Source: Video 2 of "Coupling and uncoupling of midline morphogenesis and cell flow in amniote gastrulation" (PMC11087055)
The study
The authors film cell movements in the epiblast of early chick embryos and manipulate cell polarity signalling, cell division or axis-inducing signals, to ask how large-scale cell flow relates to formation of the primitive streak (PS), the earliest midline structure.

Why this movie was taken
It compares two cultured embryos from the pre-streak stage towards stage HH3. Left panel: control, treated with the solvent DMSO. Right panel: treated with 100 µM aphidicolin, a DNA polymerase inhibitor used to block cell division. Epiblast cells are tagged by electroporation of a fluorescein-labelled oligo. Flowtrace processing turns their movement into trails running from green (earlier) to yellow (later), each a 30 min projection. Spinning disk confocal, 4x objective; images were acquired every 3 min, and imaging is stated as 10 h. No clock is printed, and the time between movie frames is not stated. Arrows mark anterior (A, upper left), posterior (P, lower right), left (L, lower left) and right (R, upper right). "PS" labels the primitive streak. Scale bars 200 µm.

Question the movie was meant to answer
How do epiblast cells move over time with and without cell division, and does the pattern differ between the two embryos?

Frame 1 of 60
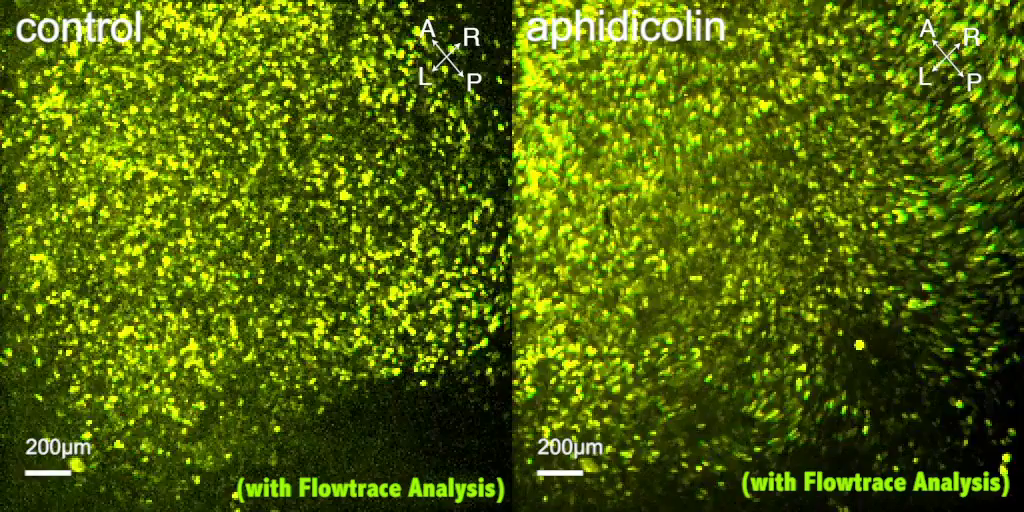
The chick epiblast is a one-cell-thick epithelium whose cells divide, exchange neighbours and, at the posterior midline, ingress to form mesoderm and endoderm through the primitive streak. In other work on chick embryos, epiblast cells on each side of the midline circulate in two counter-rotating "polonaise" flows that converge posteriorly as the streak forms, with myosin-driven junction contraction and cell intercalation among the proposed drivers. Division loosens epithelial packing and supplies cells, so this experiment asks which parts of the flow and the streak depend on it. Aphidicolin stalls DNA replication and so stops cells reaching mitosis, though cells already past S phase may still divide once.

Both epiblasts still look pre-streak: fluorescein-tagged cells are scattered through the sheet, and neither has a distinct midline structure. Control cells have barely moved over the projection window, since most appear as compact dots. Aphidicolin-treated cells are already displaced, leaving short two-tone trails, longest toward the right and posterior side. Because trail direction varies across the tissue, simple drift of the whole embryo is unlikely to explain it all, but tissue stretching or settling in culture could contribute. No paired vortices can be identified yet, and one early difference between two embryos cannot be assigned to the drug.

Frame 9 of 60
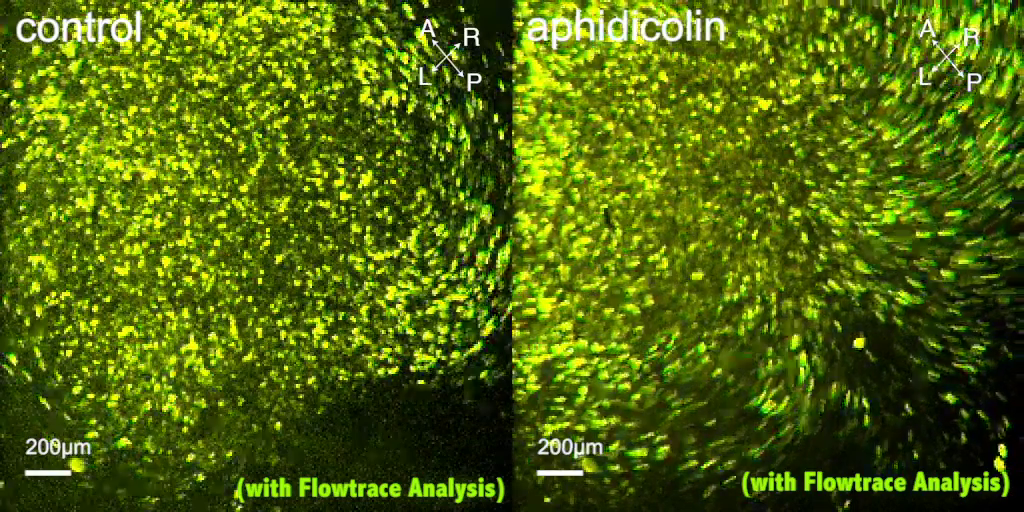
The epiblast is switching from near rest to coordinated flow, and the aphidicolin-treated sheet is drawing inward rather than rotating. In the control, cells along the right and posterior periphery now leave aligned, curved trails, while central cells remain mostly compact dots. A few left-edge cells have begun to move, but the untagged left-posterior area hides any matching arc. In the aphidicolin embryo, trails have lengthened on both sides of the posterior midline and run medially from both flanks toward the central epiblast, with the anterior tissue slower.

Neighbouring cells sharing a direction suggests forces passing through adherens junctions, probably from actomyosin contraction and intercalation around the posterior epiblast. Cells arriving from both sides with no return flow means the treated tissue is converging and probably losing area; this could precede polonaise-like flow, and marginal tension could also contribute. Division is therefore probably not needed to initiate large-scale movement, but how fully mitosis is blocked cannot be seen here, and the treated embryo may simply be further along. Neither embryo shows a definite streak.

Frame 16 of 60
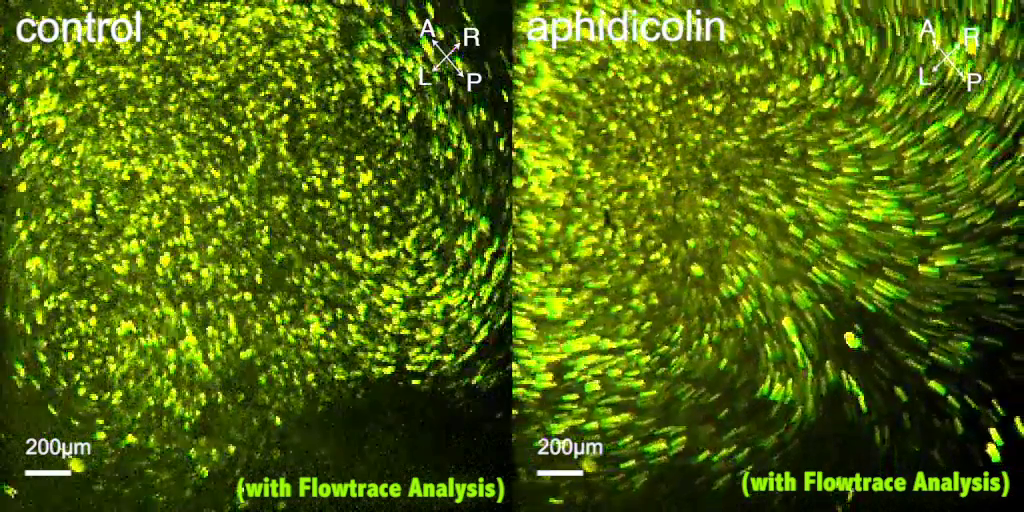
Coordinated flow has strengthened markedly in the aphidicolin-treated epiblast and less in the control. Because each trail spans a fixed 30 min, longer trails mean faster cells: many treated cells now travel far further per window than at the previous frame. Their paths run inward from the right and left flanks and forward from the posterior midline, meeting around slow anterior-central cells, so the sheet is mainly converging and its central tissue is shrinking in area. A bright clump near the midline creeps anteriorly with this flow. Neither side has a closed loop, so paired, polonaise-like flow is at most beginning. Apical contraction, closer packing or cells leaving the surface could each cause the area loss.

In the control, which shows little area loss, right-posterior cells stream along a clearer arc, left-side cells show more short trails, and the centre has just begun to creep anteriorly, more slowly than the rim. A faint return flow is therefore starting there.

Sustained acceleration under aphidicolin suggests contraction and intercalation can drive flow with little division. In other work blocking division lowers epiblast fluidity and disturbs rotational flow (PMC7511600), so a stiffer sheet does not readily explain faster cells; embryo-to-embryo timing could. No streak is evident in either embryo.

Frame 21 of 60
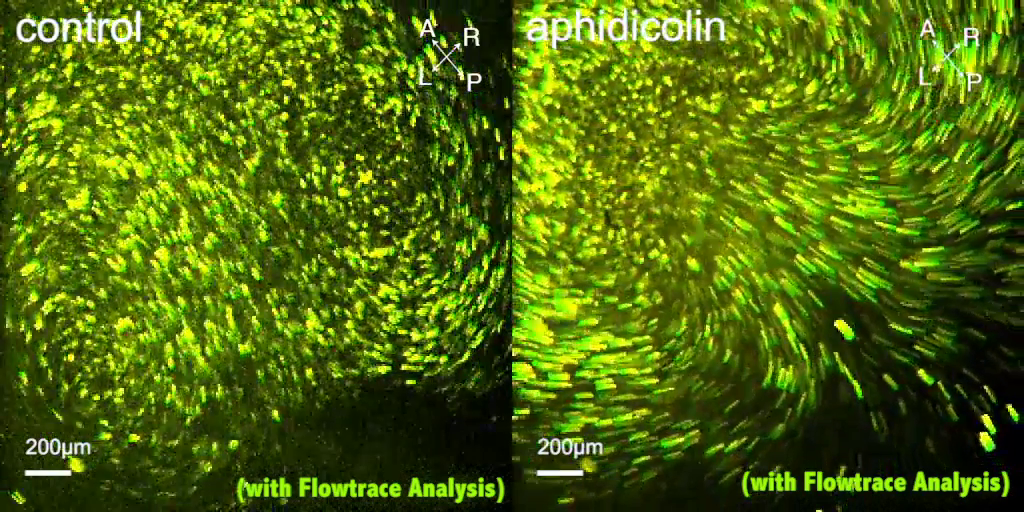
The control epiblast's central return flow has strengthened clearly, with much of its left-central tissue mobilised. Cells that were compact dots now leave aligned short trails running broadly anteriorly, while trails on the left side begin to curl around a slow patch. Right-flank cells still stream posteriorly and bend inward, leaving a second slow patch inside their arc. Peripheral flow returning through the centre around two quiet cores suggests emerging polonaise vortices, probably because posterior contraction and intercalation pull in the flanks and push midline cells forward within a continuous sheet.

The aphidicolin-treated epiblast keeps its inward-converging layout, with modestly faster flow: the posterior midline clump has stretched from a blob into a short anterior-directed trail, as expected if the midline stream is speeding up.

The control's later start could reflect differing developmental timing or a drug effect on the treated embryo. The two patterns are not yet alike: the control's central tissue holds its area while it begins to circulate, whereas the treated tissue is still contracting. Neither shows a definite streak.

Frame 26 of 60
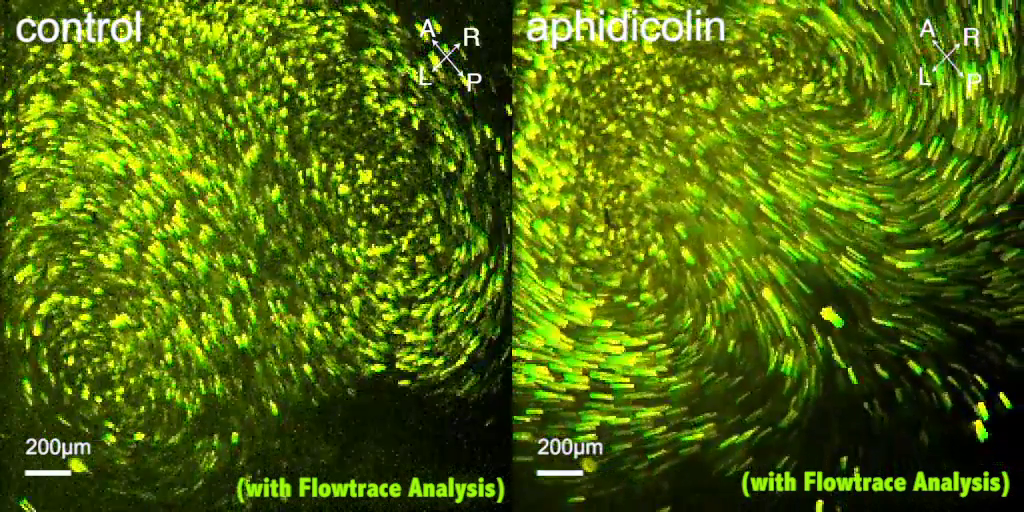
The control epiblast has organised its movement into two counter-rotating circulations, so the polonaise pattern that was only emerging is now much clearer. Left-central cells leave longer trails that run anteriorly, then splay toward the left margin, while trails farther posterior curl around a slow core on the left. Right-flank cells still sweep posteriorly and turn inward around a second quiet patch. Because the sheet is continuous, cells drawn posteriorly along the flanks probably displace midline cells anteriorly, giving this return flow.

The aphidicolin-treated epiblast is changing course from convergence toward rotation: right-flank cells that were heading medially now turn more posteriorly and bend around a slow right-sided core, left-flank cells turn in toward the midline, and the midline clump advances anteriorly. Its anterior side remains less completely looped, and the sheet is still losing area.

The convergence of the two patterns weakens the idea that division sets flow geometry. Treated cells still move faster, but drug effect and developmental timing remain inseparable. Neither embryo shows a definite streak, so clear circulation precedes any visible one here.

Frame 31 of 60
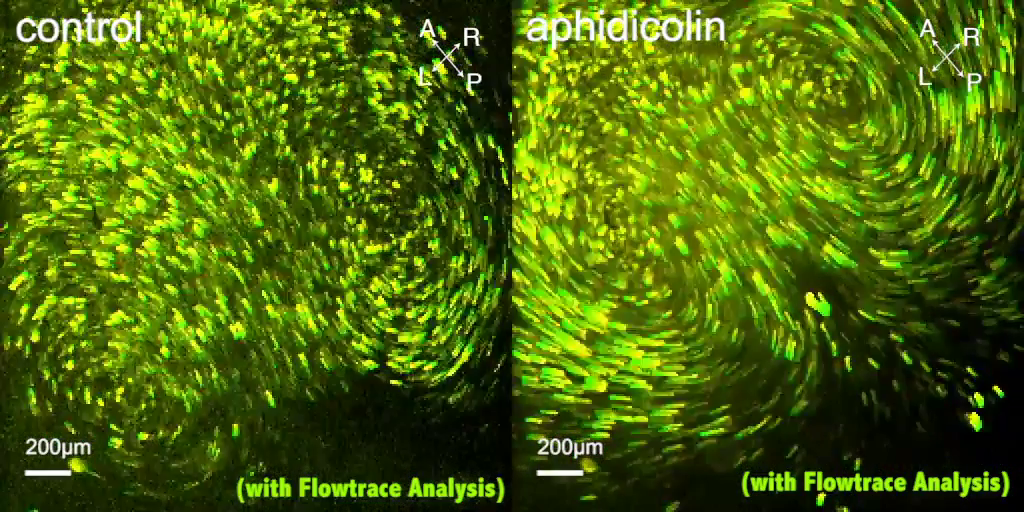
The right-sided circulation in the aphidicolin-treated epiblast has now closed into a nearly complete vortex, its core shifting posteriorly by about 0.2 mm as the loop completes. Cells on its anterior side, mostly dots before, leave short arcs around a slow core, joining the fast flank stream to the midline return flow. Trails lengthen from core to rim, so the sheet is shearing rather than turning as a rigid disc, and its cells must deform or exchange neighbours. In other work on chick epiblast, division promotes such rearrangement (PMC7511600). Here junction remodelling by contraction and intercalation probably suffices, if the block is effective. The left loop remains more open anteriorly. The midline clump moves farther anteriorly and its leading end forks, suggesting that it contains several cells or fragments now separating slightly.

The control keeps its paired circulation, with clearer curling around both the right and left cores; faint trails now bend round the posterior side of the left one. Treated cells remain faster, and neither epiblast shows a definite streak.

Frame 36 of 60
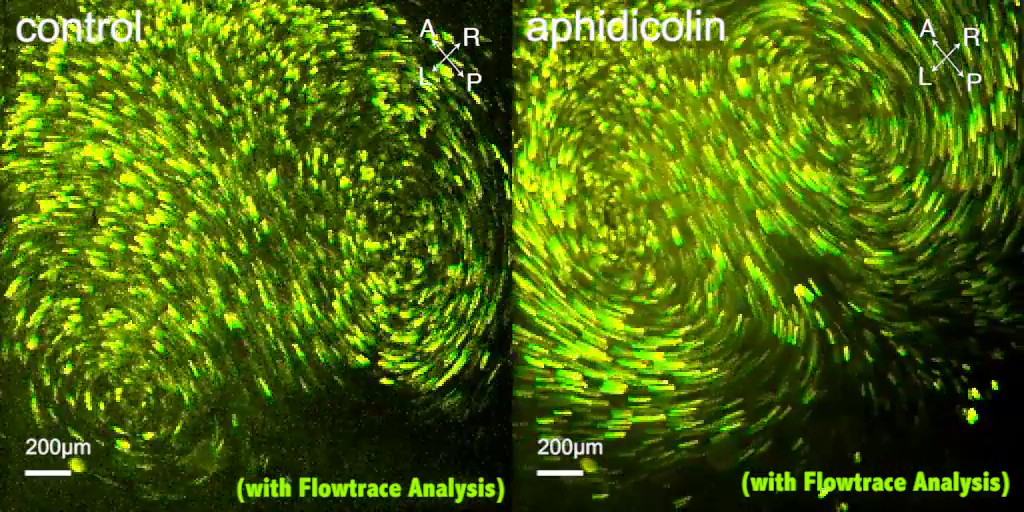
Both epiblasts now sustain paired vortices. In the control, left-central cells leave longer trails that splay to the left margin and bend posteriorly there, joining clearer rings around the left core; right-sided cells also curl more tightly around their core. This return path is expected when midline cells advance within a continuous, laterally confined sheet.

In the aphidicolin-treated epiblast, the left loop is now closing as well: anterior-left cells, mostly dots before, leave short arcs around a slow core, while the right vortex persists. Two-sided circulation can therefore mature under the drug, probably through continued contraction and intercalation, if division is effectively blocked. The midline clump still creeps anteriorly, but its trail is shorter although the midline cells around it keep their speed, and a thin fragment has begun to separate beside it. The clump is therefore probably poorly coupled to the moving sheet.

Treated flow has levelled off while the control keeps gaining, so the speed difference is narrowing. This fits a timing offset better than a lasting drug effect, although one embryo each cannot settle it. The dark posterior midline wedge is poorly labelled tissue and cannot be read as a streak.

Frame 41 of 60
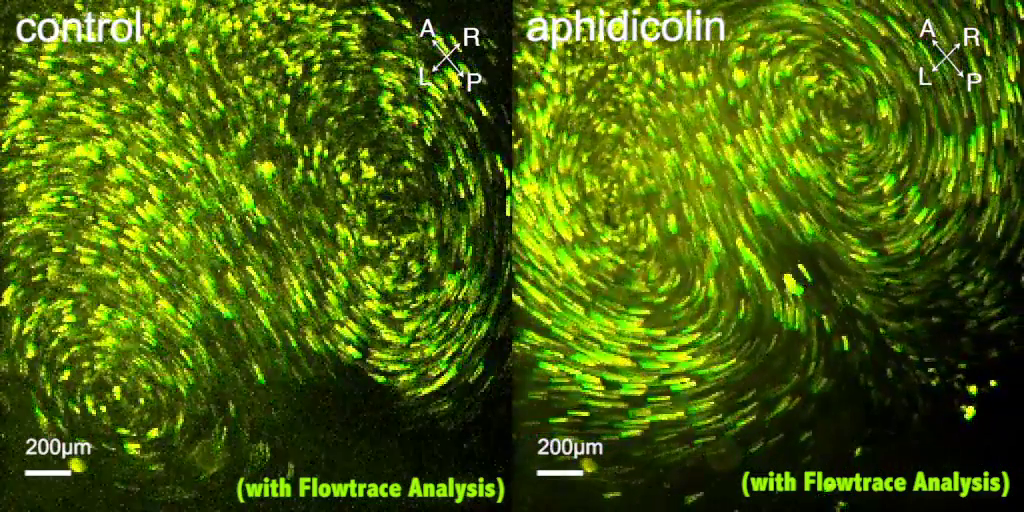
Both epiblasts are holding steady two-sided circulation rather than entering a new phase. In the control, central cells between the two cores leave somewhat longer, more parallel anterior-directed trails, so the midline return flow is strengthening while cells keep circling the right and left cores. Sustained inward turning of the flanks probably keeps displacing this tissue forward, and the sparsely tagged posterior wedge advances anteriorly with it.

In the aphidicolin-treated epiblast, long trails still sweep from both flanks into the midline. Left-sided cells trace a slightly clearer loop around their slow core, which drifts about 0.1 mm anteriorly while the right core stays put. Circulation therefore continues well after onset under the drug, as expected if junction contraction and intercalation, rather than ongoing division, sustain it; the completeness of the block remains unseen.

The midline clump advances only slightly while the fragment that split from it and adjacent cells leave much longer anterior trails, so the clump may be dying cells or cells poorly coupled to the sheet. Neither embryo shows a definite streak.

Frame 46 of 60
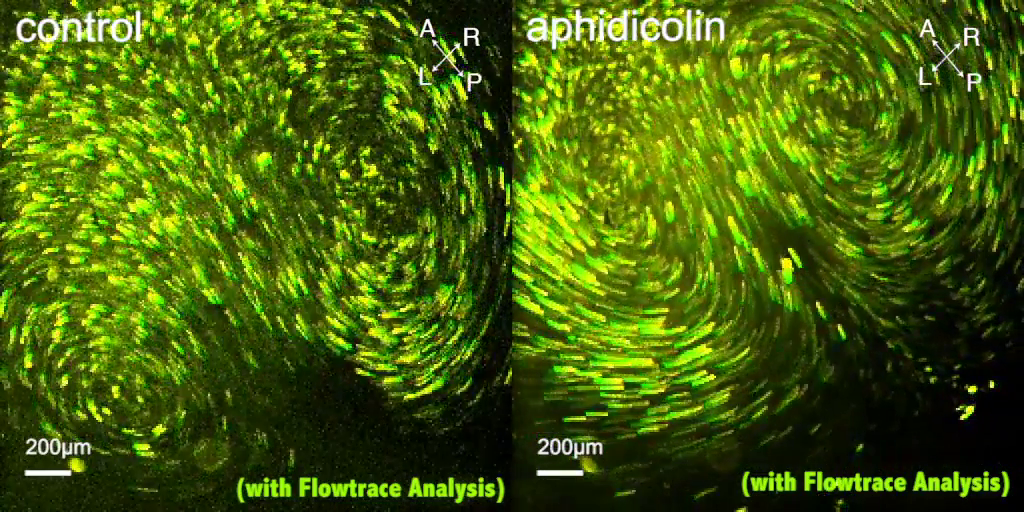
Both epiblasts keep circulating in the same layout, but only the control is still gaining. Its cells trace cleaner, more complete rings around the left core, right-posterior cells turn inward faster, and the sparsely tagged posterior tissue between the two vortices reaches about 0.1 mm farther anteriorly, as expected if the midline return flow carries it forward. In the aphidicolin-treated epiblast, left-flank cells still sweep posteriorly and turn into the midline in long, aligned trails, but no faster than before.

Three of the four cores barely shift while cells stream around them, so the pattern persists even though the cells composing it change. The treated left core instead keeps creeping anteriorly. Sustained, localised forces, probably posterior contraction and intercalation, may hold the flow in place, and the treated left side may be losing ground as its sheet goes on contracting. Persistence under the drug supports division not being needed for maintenance, if the block is effective. The treated midline clump creeps anteriorly behind faster neighbours, consistent with weak coupling to the sheet. Neither embryo shows a definite streak; the dark posterior tissue could include one but is too poorly tagged to tell.

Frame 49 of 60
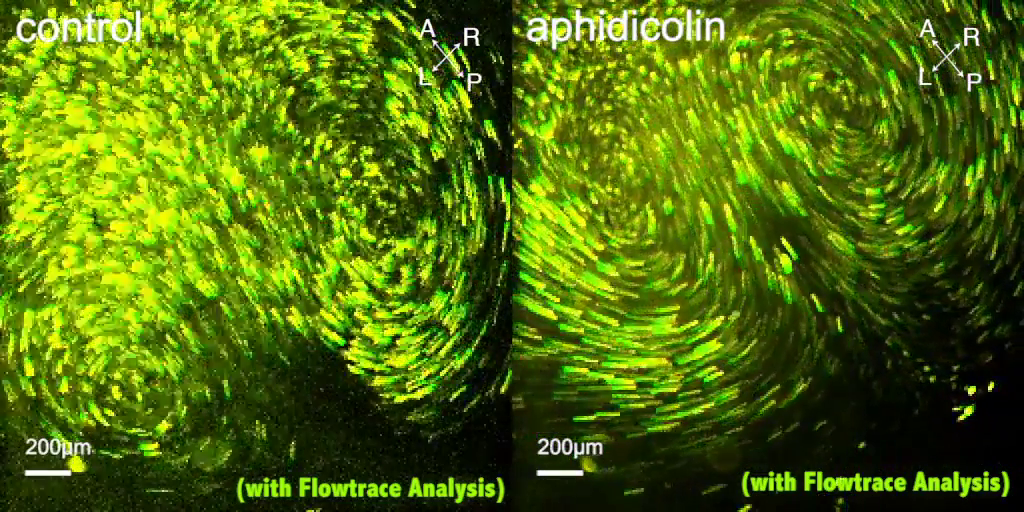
Both epiblasts keep circulating without entering a new phase. Control cells still run anteriorly between the two vortices, splay toward the left margin and circle the right and left cores. The control's abrupt, panel-wide brightening is too sudden to be biological: it thickens and merges the trails, so it cannot be read as faster flow, cell proliferation or denser packing. Cell directions stay the same through it.

In the aphidicolin-treated epiblast, both flank streams still turn into the midline, and cells shear around a steady right core and a slowly drifting left one. The midline clump hardly advances, whereas tagged cells just posterior to it close the gap, again suggesting weak coupling to the sheet. Steady flow with little acceleration suggests that driving forces, probably posterior contraction and intercalation, are roughly balanced by tissue drag, with or without the drug. Neither embryo shows a definite streak, and the posterior midline remains too poorly tagged to judge ingression.

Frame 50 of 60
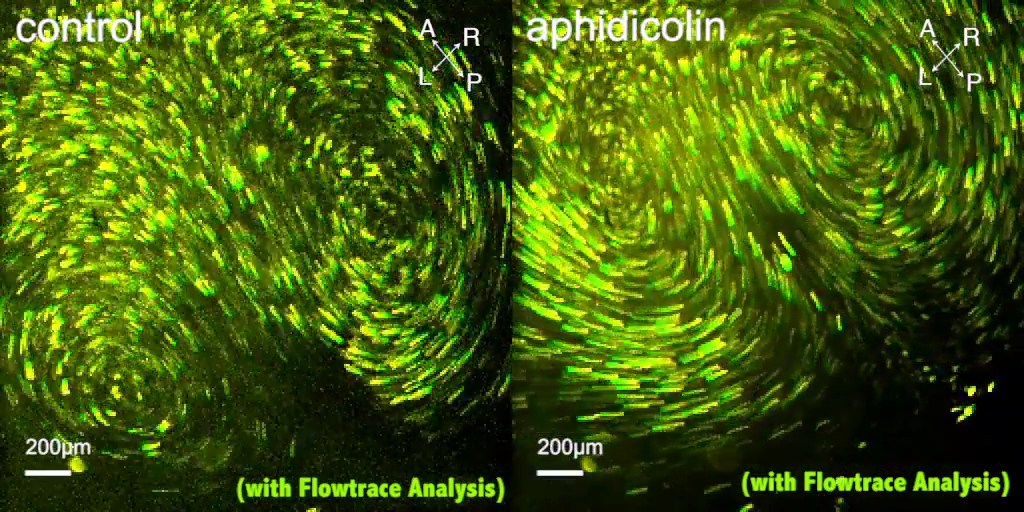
Neither epiblast changed its circulation over this short interval. The control's brightening has vanished as abruptly as it came, confirming that it was an imaging or display effect rather than a change in cell number, packing or speed.

With its trails separate again, the control's left-central tissue shows a smooth gradient of direction. Cells nearer the midline run anteriorly in parallel, while those farther left turn progressively toward the left margin and feed the left vortex. Such gradual turning between neighbours fits a cohesive epithelium shearing as it flows, with cells probably held by adherens junctions and exchanging neighbours, rather than cells migrating independently.

Aphidicolin-treated cells still stream in from both flanks around slow cores. The midline clump barely moves, and the late part of its trail is fading while the early part stays bright, so its signal is being lost: the cells may be dying, detaching or dropping out of focus. No definite streak is visible in either embryo.

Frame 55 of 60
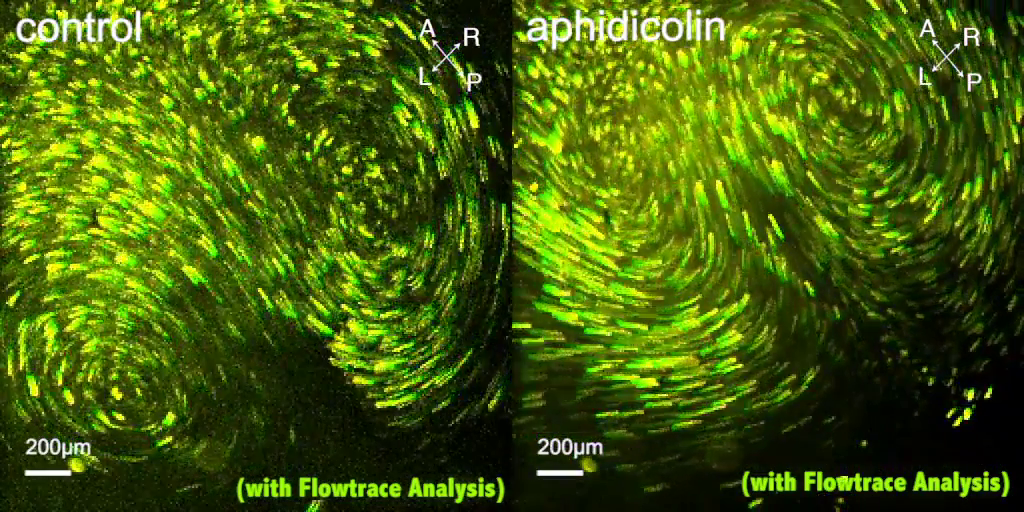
Both epiblasts keep their paired circulation, and the clearest event is the loss of the bright midline clump in the aphidicolin-treated embryo. It had shrunk to a spot carrying only the early part of the trail coding, then vanished, so its signal was lost partway through a projection window rather than carried off by the flow. The thin fragments just ahead of it keep moving anteriorly with their neighbours. This fits my earlier suggestion of weak coupling: the clump probably consisted of dying or extruded cells that detached, though ingression or leaving the focal plane is also possible.

Treated left-flank cells still sweep toward the midline and turn anteriorly, so the circulation does not depend on that clump. In the control, right-posterior cells push slightly farther toward the midline while the left core stays put, consistent with sustained posterior contraction and intercalation. Neither embryo shows a definite streak.

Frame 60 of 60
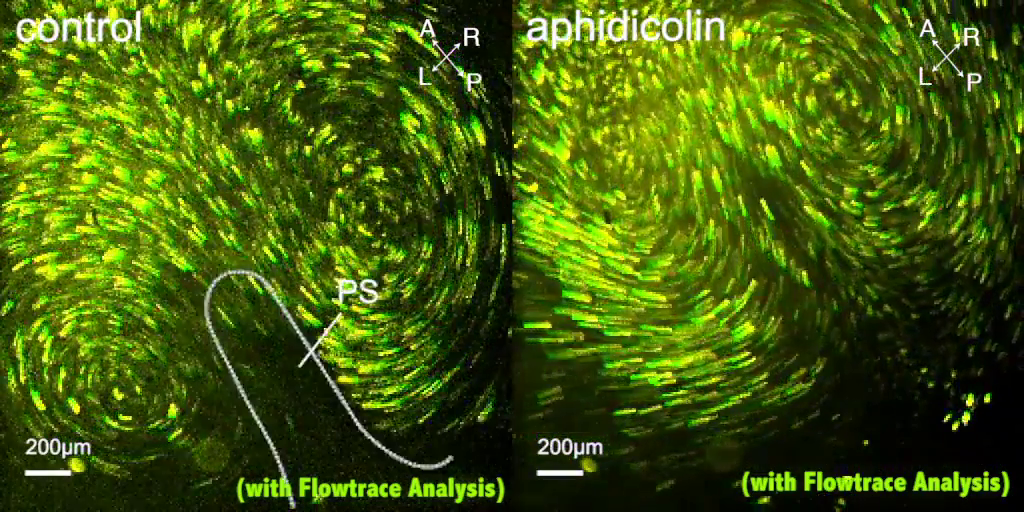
The control epiblast now has an identified primitive streak between its two persistent vortices. The authors' outline, which appears at frame 58, places it along the posterior midline, its tip pointing anteriorly; the outline's sudden appearance marks their identification, not the moment the streak formed. Right-sided cells keep turning in along its flank while left-sided cells circle their stable core. The outline follows the sparsely tagged wedge that had been advancing anteriorly for many frames, though ingression itself remains unseen.

Aphidicolin-treated cells still run in long trails around both cores and forward along the midline, yet no streak is outlined or evident there. A poorly tagged wedge has been carried forward along its midline too, so such a wedge alone does not identify a streak. If the missing outline means a missing or severely reduced streak, as reported in other aphidicolin-treated chick embryos (PMC11831138), large-scale circulation can persist without normal streak formation. Contraction and intercalation probably suffice for flow, whereas streak building may need division to supply cells or keep the tissue rearranging and ingressing. Poor posterior tagging, drug toxicity and one embryo per condition limit that conclusion, and the degree of mitotic block remains unseen.

